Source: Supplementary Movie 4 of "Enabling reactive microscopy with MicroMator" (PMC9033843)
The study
The authors present MicroMator, software that lets a microscope analyse images during an experiment and act on the outcome. One test case is controlling gene expression with light in budding yeast (S. cerevisiae), using different control strategies.

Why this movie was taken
It shows the population closed-loop experiment. The cells (strain IB44) carry the light-responsive transcription factor EL222, which drives the red fluorescent protein mScarletI. A model of the average cell and the measured mean fluorescence are used to choose, in real time, one light profile given to all cells, aiming to bring the mean to a set target. Cells grow as a monolayer in a microfluidic plate at 30 °C, imaged with a ×63 objective. Single panel: bright-field in grey, mScarletI fluorescence overlaid in red. In these experiments bright-field was taken every 3 min and fluorescence every 6 min. The topmost 10% of the image is not illuminated for fluorescence, so lack of red there is not informative. No clock or scale bar is visible in the frames supplied.

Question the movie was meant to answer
How do the cells' mScarletI levels behave over time, across the population and from cell to cell, when all cells receive the same feedback-chosen light?

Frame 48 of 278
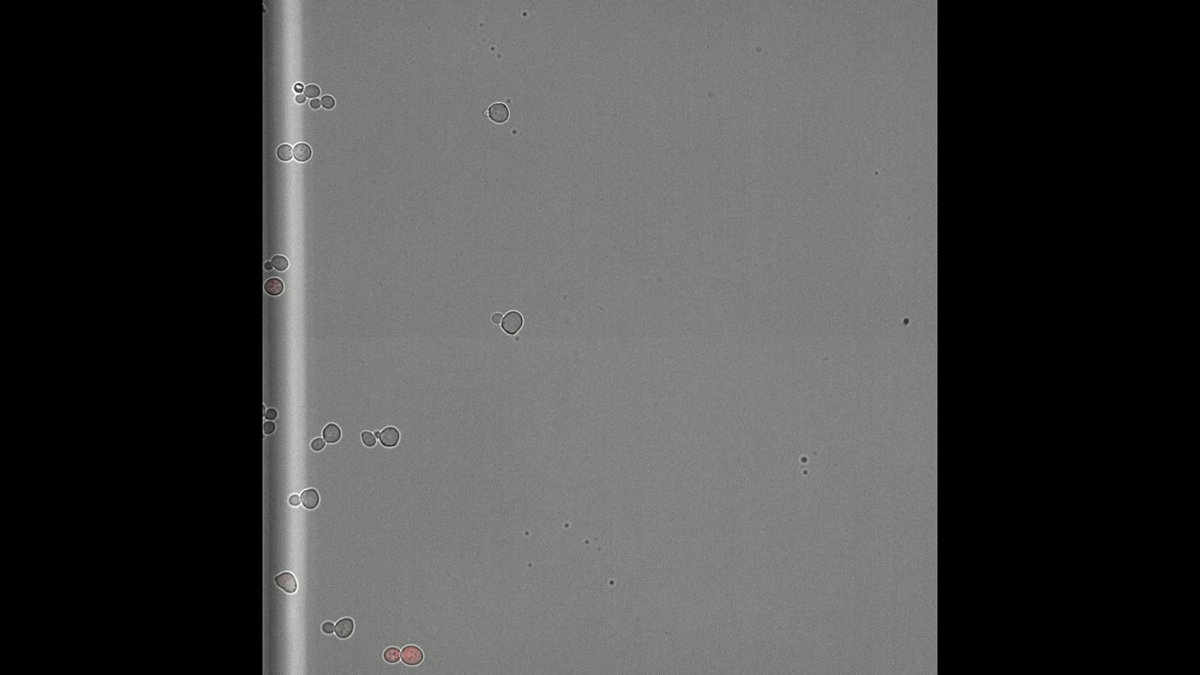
These budding yeast carry a light-operated gene switch. In EL222, known from other work, blue light drives a flavin-cysteine bond that frees the DNA-binding domain, so the protein dimerises and activates its target promoter, here driving mScarletI. In the dark EL222 relaxes quickly, but mScarletI must be transcribed, translated and matured, so fluorescence lags light by tens of minutes. The protein is generally stable, so its level falls mainly by dilution as cells grow and divide. The controller can therefore push expression up, but must largely wait for growth to bring it down. Because every cell in the lit area receives the same light, feedback can correct the mean but not differences between cells.

The population is still small, with scattered founders and little clusters. Many cells carry buds, from a tiny emerging one to nearly mother-sized, which suggests active, unsynchronised cycling. Most show no visible mScarletI, so the population is probably near its uninduced state or in the lag after first light; one frame cannot separate these. The exceptions are a mother with its large bud, both fluorescent as expected if they share or inherit protein, one unbudded cell by the chamber edge and, faintly, a pear-shaped cell. They may be early or strong expressers, though autofluorescence from unhealthy cells remains possible.

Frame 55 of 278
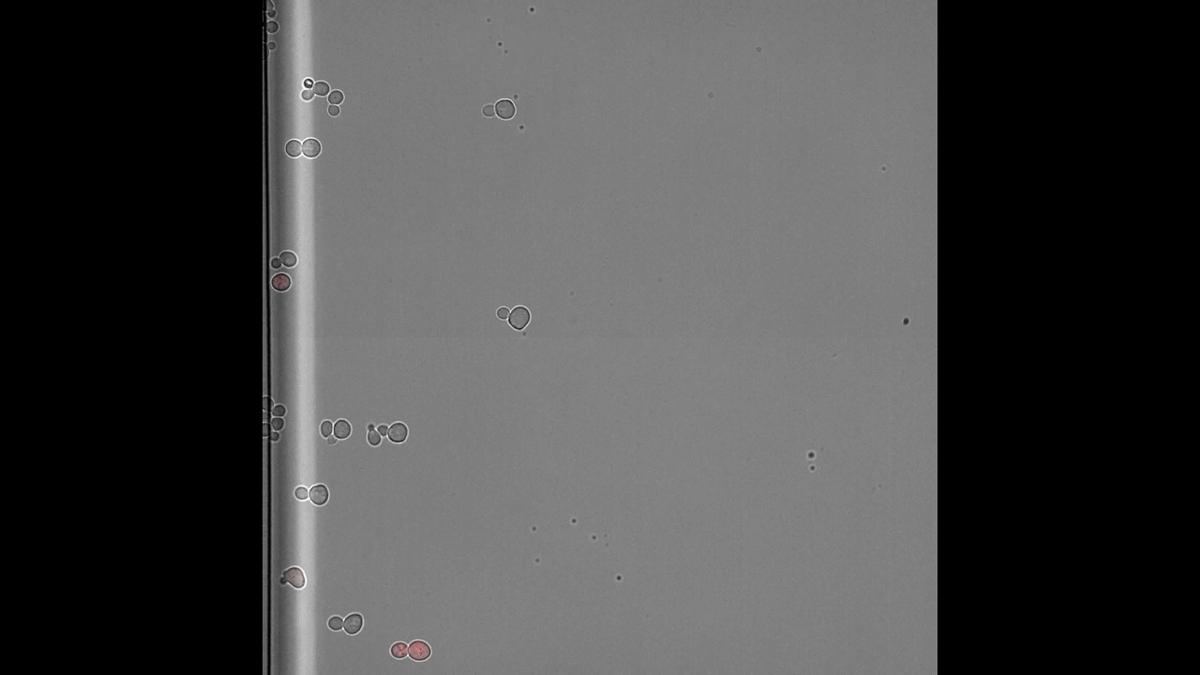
The yeast are growing and budding while most still make no visible mScarletI, so the cell cycle is running ahead of any detectable reporter output. Over roughly 20 min, if frames follow the 3-min bright-field interval, the upper isolated mother enlarges its bud from a nub to a substantial bud. In the group of three, the outer daughter-like cell starts a bud of its own. In the neighbouring pair, the smaller cell swings against its partner and a new bud then appears near their junction, which suggests cytokinesis was already complete. The extra cells along the chamber edge come into view with stage drift, so they do not count as births.

The pear-shaped cell shows faint fluorescence and a new knob at its tip, probably a bud. The bright pair and bright unbudded cell barely change in size or signal. With little growth, they would dilute mScarletI slowly, though this also keeps autofluorescence from unhealthy cells possible. The uninduced or lagging state of the rest remains unresolved.

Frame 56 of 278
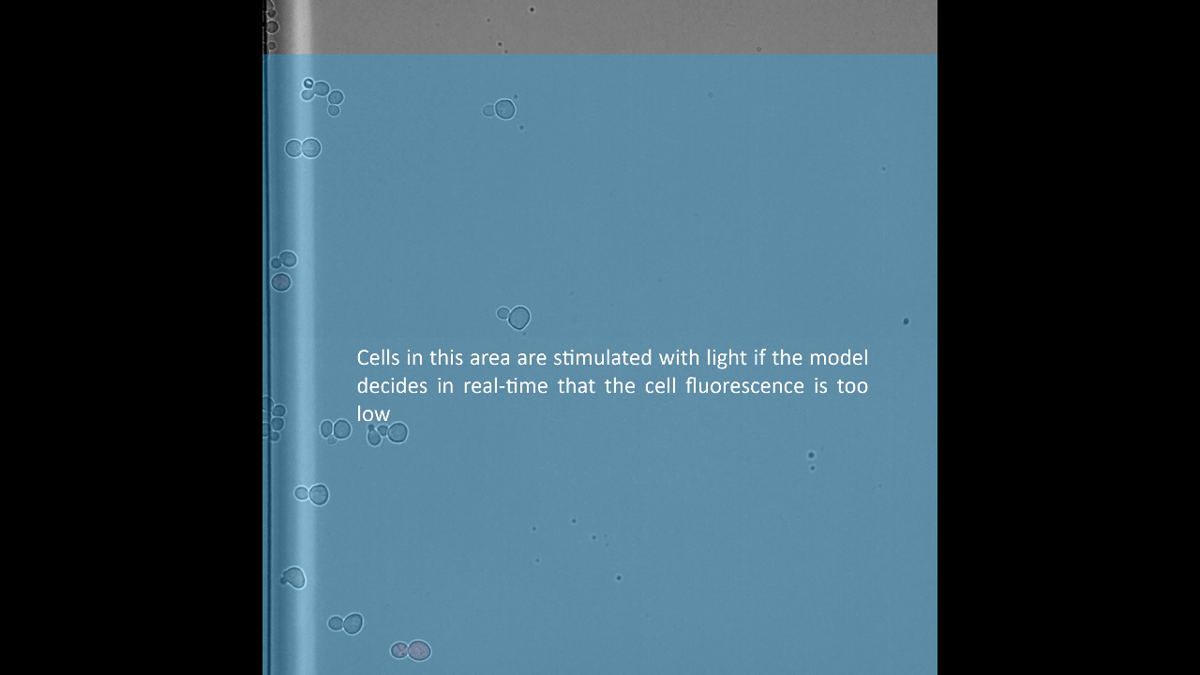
The yeast did not visibly change: every bud keeps its size and position, so this is probably a held image for the caption, not another growth interval. The bright pair and the bright unbudded cell look weaker only because the explanatory tint covers them; real mScarletI loss by dilution would need growth, and none is seen.

The caption gives the feedback rule: light is given when the model judges fluorescence too low. With most cells still dark, the controller would be expected to call for light, but the tint marks where light can be delivered and does not show that it is on now. If it is, EL222 would probably bind its promoter within seconds to minutes, well before mature mScarletI appears. The few cells in the top strip lie outside the stimulated area, so their darkness says nothing about the switch.

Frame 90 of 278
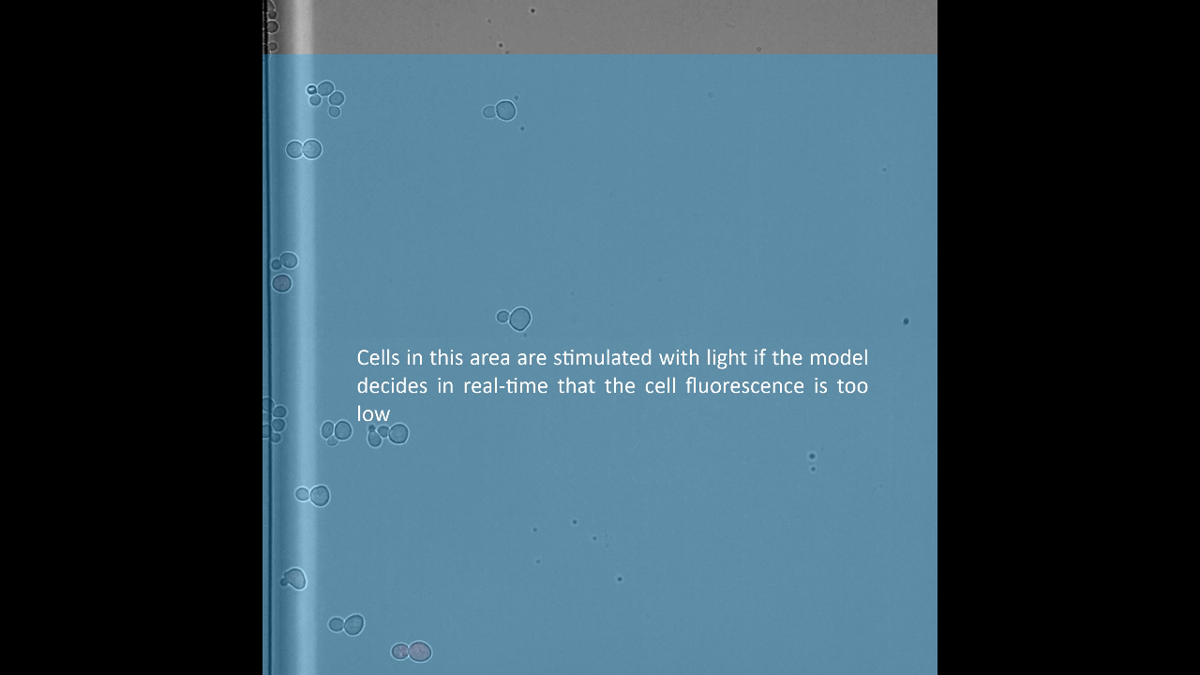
The yeast resume slow growth and rearrangement, still with no new visible mScarletI. Nearly all of this interval is the held image suggested earlier, and the cells change only at its end, so the biological time elapsed is probably minutes, not the 100 min the frame count would imply.

In the upper cluster, the small cells swing around their larger neighbour and pack into a tighter group. Such pivoting suggests that at least some are already separated by cytokinesis and held by loose wall contact, with bud growth or medium flow pushing them. The young bud at the pair's junction and the knob on the pear-shaped cell look slightly more distinct, in keeping with polarised wall growth at the bud.

The bright pair and bright unbudded cell remain the only clear mScarletI signals. If light has begun, this wait is too short for much transcription, translation and maturation, so the dark cells do not show that EL222 is inactive; the tint would also hide a weak rise.

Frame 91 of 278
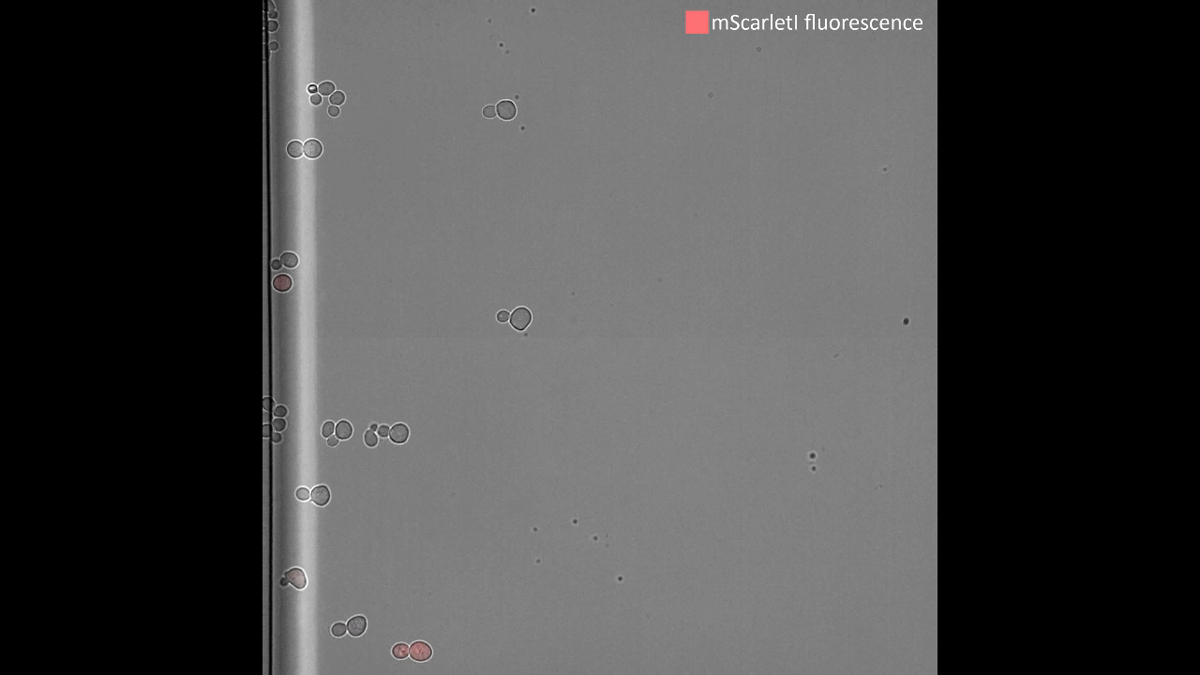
Most of the yeast still hold no visible mScarletI. With the explanatory tint gone, this is a cleaner reading than the last one: no obvious rise was hidden beneath it, though signal below the display threshold remains possible. The bright pair and bright unbudded cell look stronger only because the tint has lifted, and the pear-shaped cell shows the faint fluorescence it already had. None of this shows new synthesis.

Growth is barely resolvable over what is probably one 3-min interval. Near the bright pair, the smaller cell of a dark pair swings slightly around its larger partner, and the chain of small cells shifts at its outer end, probably from loose contacts giving way to bud growth or flow.

If the controller is lighting the cells, EL222 could already be driving transcription without a visible product. The spread between the few fluorescent cells and their dark neighbours therefore predates any visible response and cannot yet be credited to feedback.

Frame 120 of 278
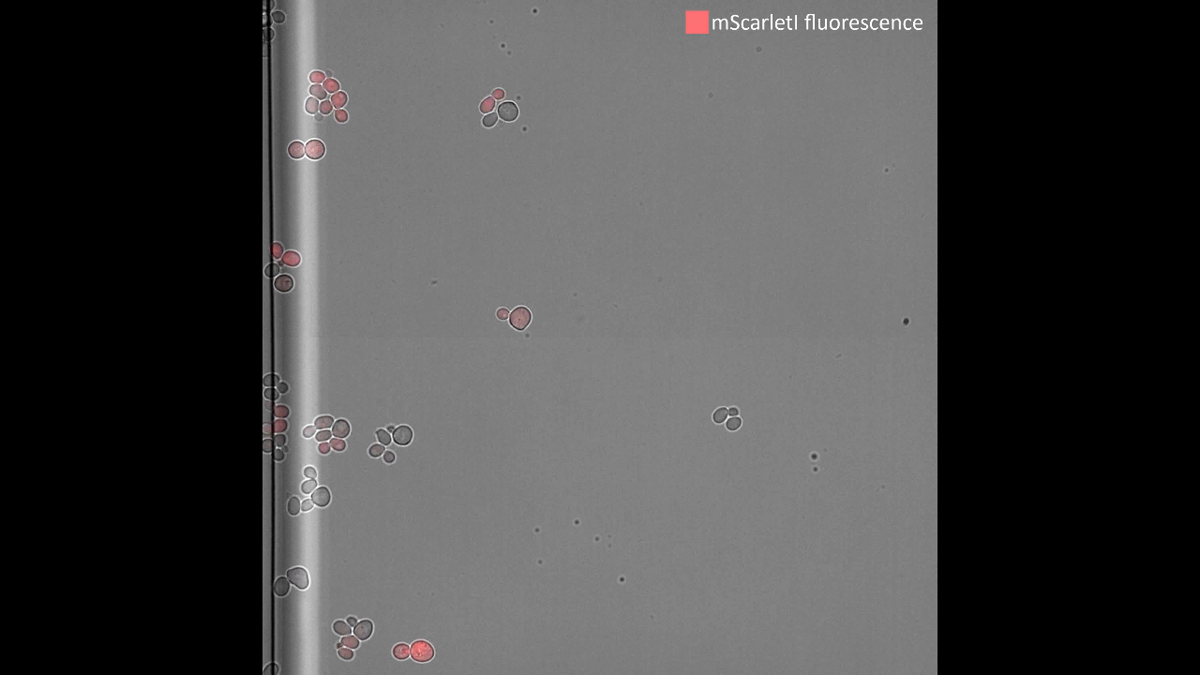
The light-driven switch is now producing protein: many yeast turn on mScarletI about 45 min into this interval and brighten over the next 40 min, if frames are still 3 min apart. That lag fits earlier EL222 activation followed by transcription, translation and maturation (about 12 min for a yeast mScarletI in other work, PMC10300134), though light onset is not visible. Meanwhile the upper cluster roughly doubles, so synthesis there outpaces dilution by growth.

Cells respond very unevenly. In the upper isolated family, the large mother and its newest bud stay dark, while its earlier daughter and that daughter's bud fluoresce. Shared cytoplasm can explain the matched pairs; the split probably reflects differences in EL222 amount or promoter activity, which population-wide light cannot correct. A budded pair arrives in open space about 20 min before the rise, becomes a trio and stays dark, so it may have missed the first light. The isolated mother loses her daughter, then fluoresces together with a new bud.

The bright pair about doubles its signal without budding, which favours real expression over autofluorescence. The faint signals of the bright unbudded cell and the pear-shaped cell instead drop together within a single image, before the rise, too abruptly for dilution or bleaching, so this is probably a display step; neither cell brightens afterwards.

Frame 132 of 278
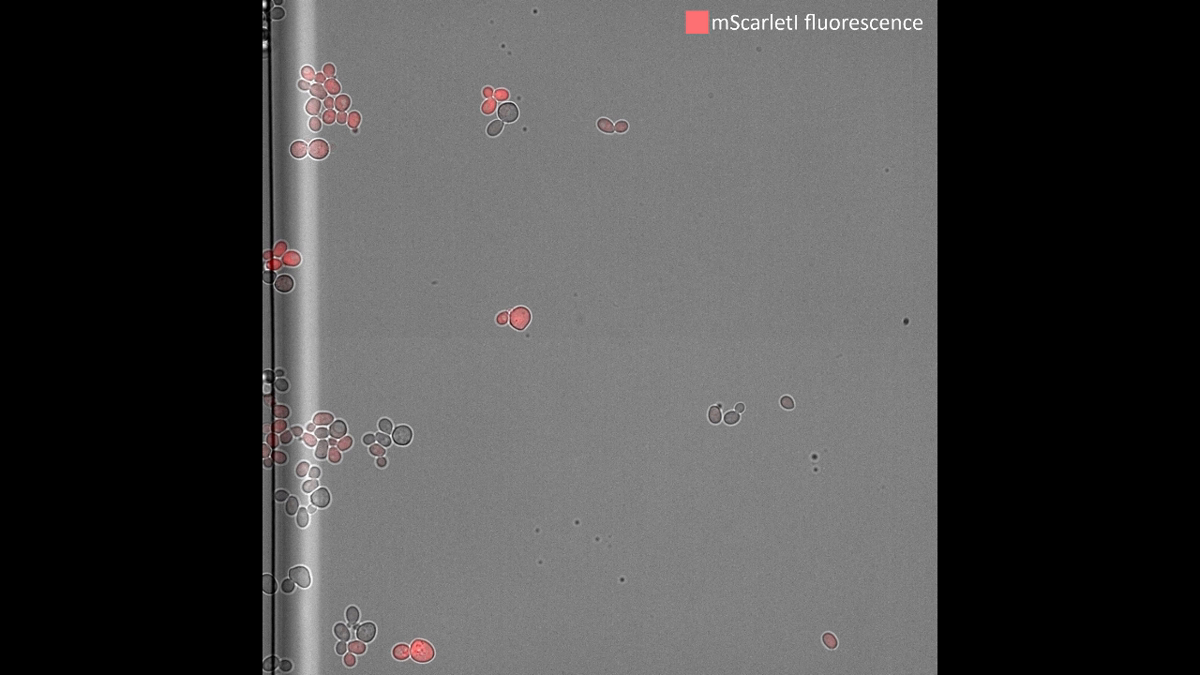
The yeast are still producing mScarletI while they divide: the mean rises by roughly 40% and the gap between bright and dark cells widens in proportion. Over about 36 min, the fluorescent daughter branch of the upper isolated family brightens strongly and puts its signal into a new bud. The dark mother makes another dark bud; her previous, nearly dark daughter vanishes between two images late in the interval, probably detached and carried off. This split persists through a new round of budding, so the difference in EL222 or promoter output outlasts at least one bud, and common light does not erase it.

Growth rate also shapes each level. The isolated mother, whose small bud barely enlarges, brightens more than twofold, as expected when protein accumulates with little dilution. The upper cluster gains several buds or cells yet stays moderately fluorescent, suggesting synthesis roughly keeps pace with dilution.

Flow moves cells in and out. A single fluorescent cell and later a faintly fluorescent pair appear in open space, and one cell of the dark trio comes loose and resettles a few cell widths away. Arrivals and losses of this kind shift the measured mean without any change in expression.

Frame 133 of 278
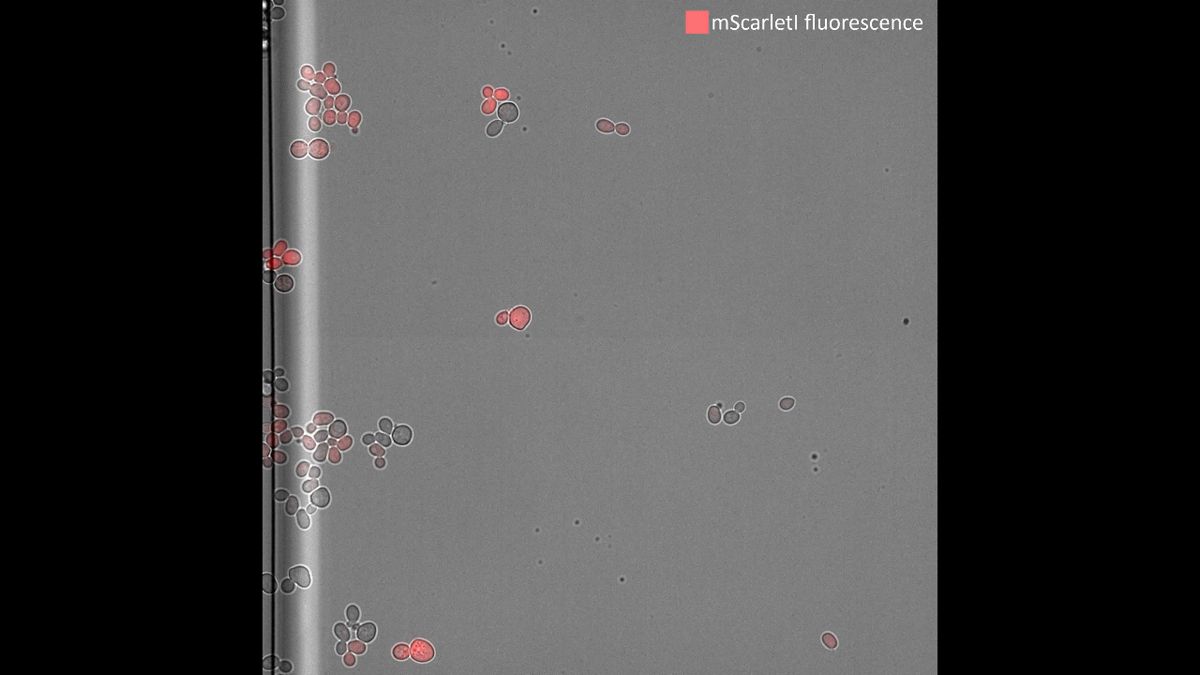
The yeast barely change over what is probably one 3-min interval: no bud clearly emerges and no cell switches mScarletI on or off. That fits the reporter's slow kinetics, since neither maturation of new protein nor dilution by growth should shift levels much in this time, and fluorescence is read only every second bright-field image.

The cell that has just come loose from the dark trio turns on the spot, and the recently arrived pair beside the upper isolated family pivots slightly. Both are therefore held loosely, which fits cells being carried off and resettled by flow.

The split within families persists. Both the small family beside the mixed cluster and the family near the bright pair contain a fluorescent cell with its fluorescent bud among darker relatives. If those dark cells respond weakly to light, as is probable but unproven, they would lower the measured mean, and the controller could reach its target only by pushing responsive cells above it.

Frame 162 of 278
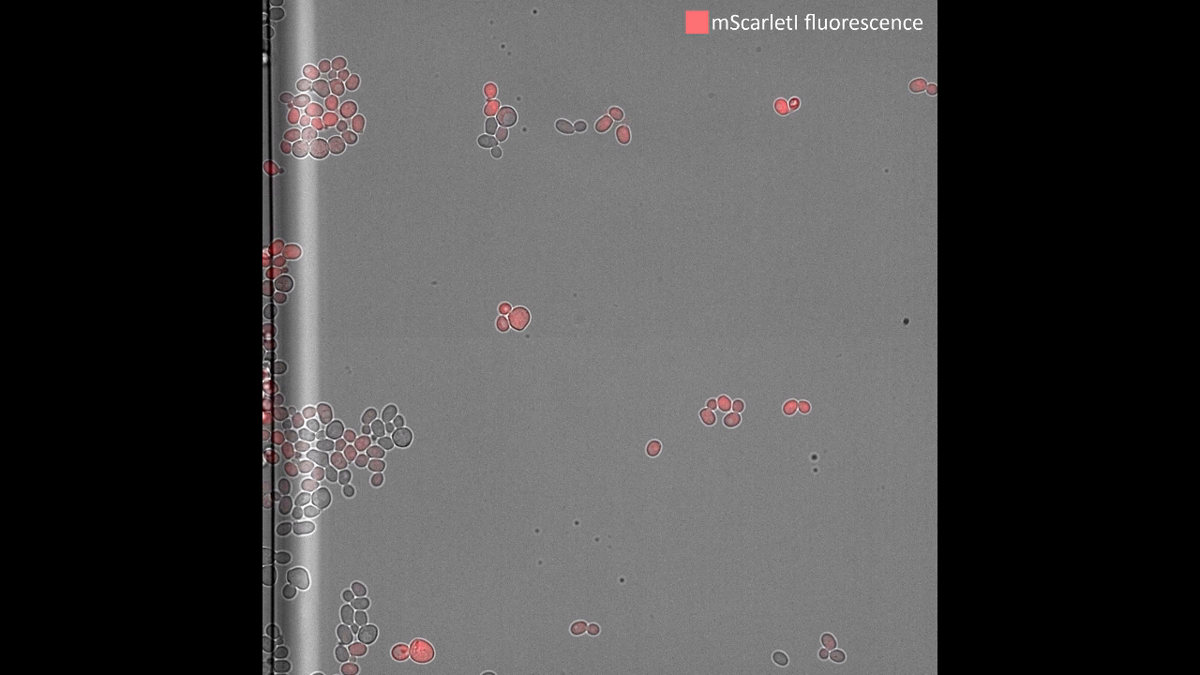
The yeast now divide about as fast as they make mScarletI, so individual levels depend on the balance of synthesis and dilution: the mean sags by about 15% and recovers only slightly. Over roughly 87 min the upper cluster nearly doubles at moderate fluorescence. The pair beneath it buds, joins the cluster and pales by almost half, as dilution predicts. The isolated mother makes a second, fluorescent bud while her own level falls slightly, whereas the non-budding bright pair remains intense.

The most informative change is in the dark trio: its family turns clearly fluorescent while budding, mostly in the last half hour, and its detached sister cell brightens somewhat earlier, as it buds. Some dark cells are therefore late responders. Differences in transcriptional timing could explain the delay, or the trio's founders may have drifted in after the first light and be answering later light.

Many cells in the edge cluster and lower family still stay dark through division. The dark mother of the upper isolated family gains at most a faint signal, and one dark daughter probably detaches and buds nearby, while a bright daughter disappears early in the interval. Shared light has not removed this spread, and several cells keep drifting in.

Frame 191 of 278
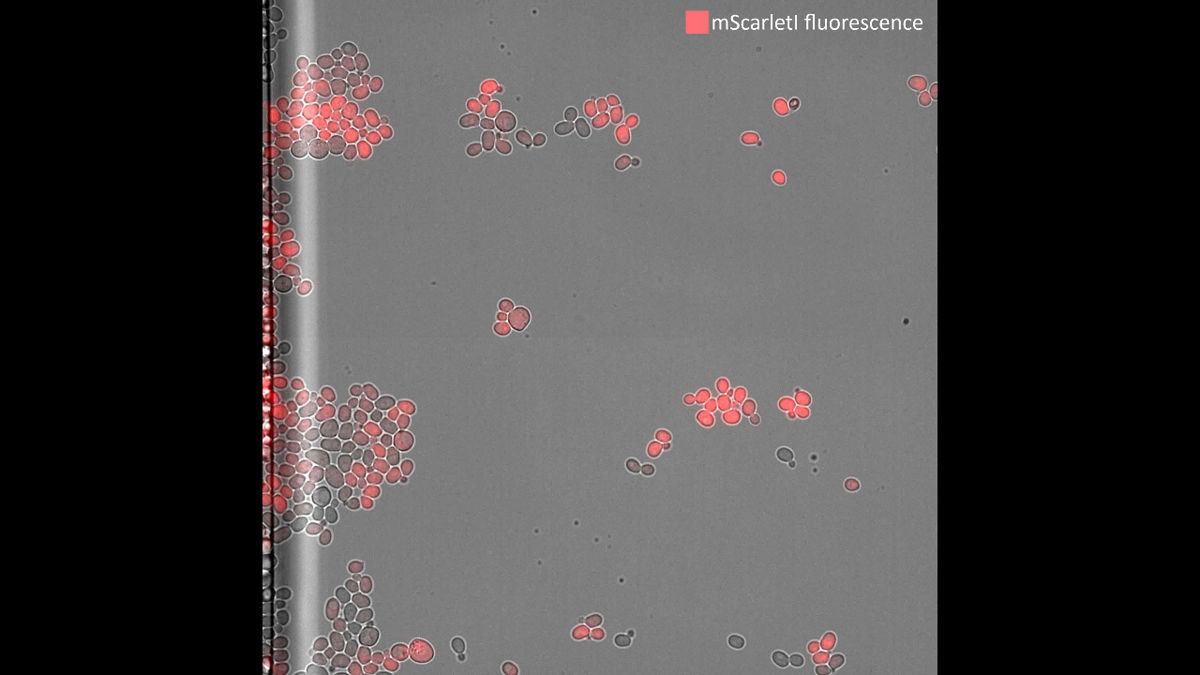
The yeast are making mScarletI faster than growth dilutes it again: the mean starts to climb about 20 min into the interval and roughly doubles over the 87 min. The central upper cluster and the former dark trio's family gain many cells yet brighten, most clearly in the second half. Renewed or stronger EL222 activation is the likely cause, acting after the usual delay, but the light is not visible. A second rise at a similar point in the study's open-loop movie, where light was precomputed, hints at a programmed step up in the target rather than only a correction for dilution.

The rise recruits more cells: much of the edge cluster's outer, previously dark group becomes fluorescent, and the dark branch of the upper isolated family gains a faint signal, so that branch responds weakly or late. Yet its detached daughter buds and stays dark only a few cell widths from a bright, dividing family, so uneven light is an unlikely explanation. A newly settled pair beside the former trio's family likewise stays weak.

The isolated large mother pales as a small new bud appears. The non-budding bright pair also fades slightly, so dilution explains it poorly; photobleaching or poor health is possible. Dark single cells keep appearing, probably carried in.

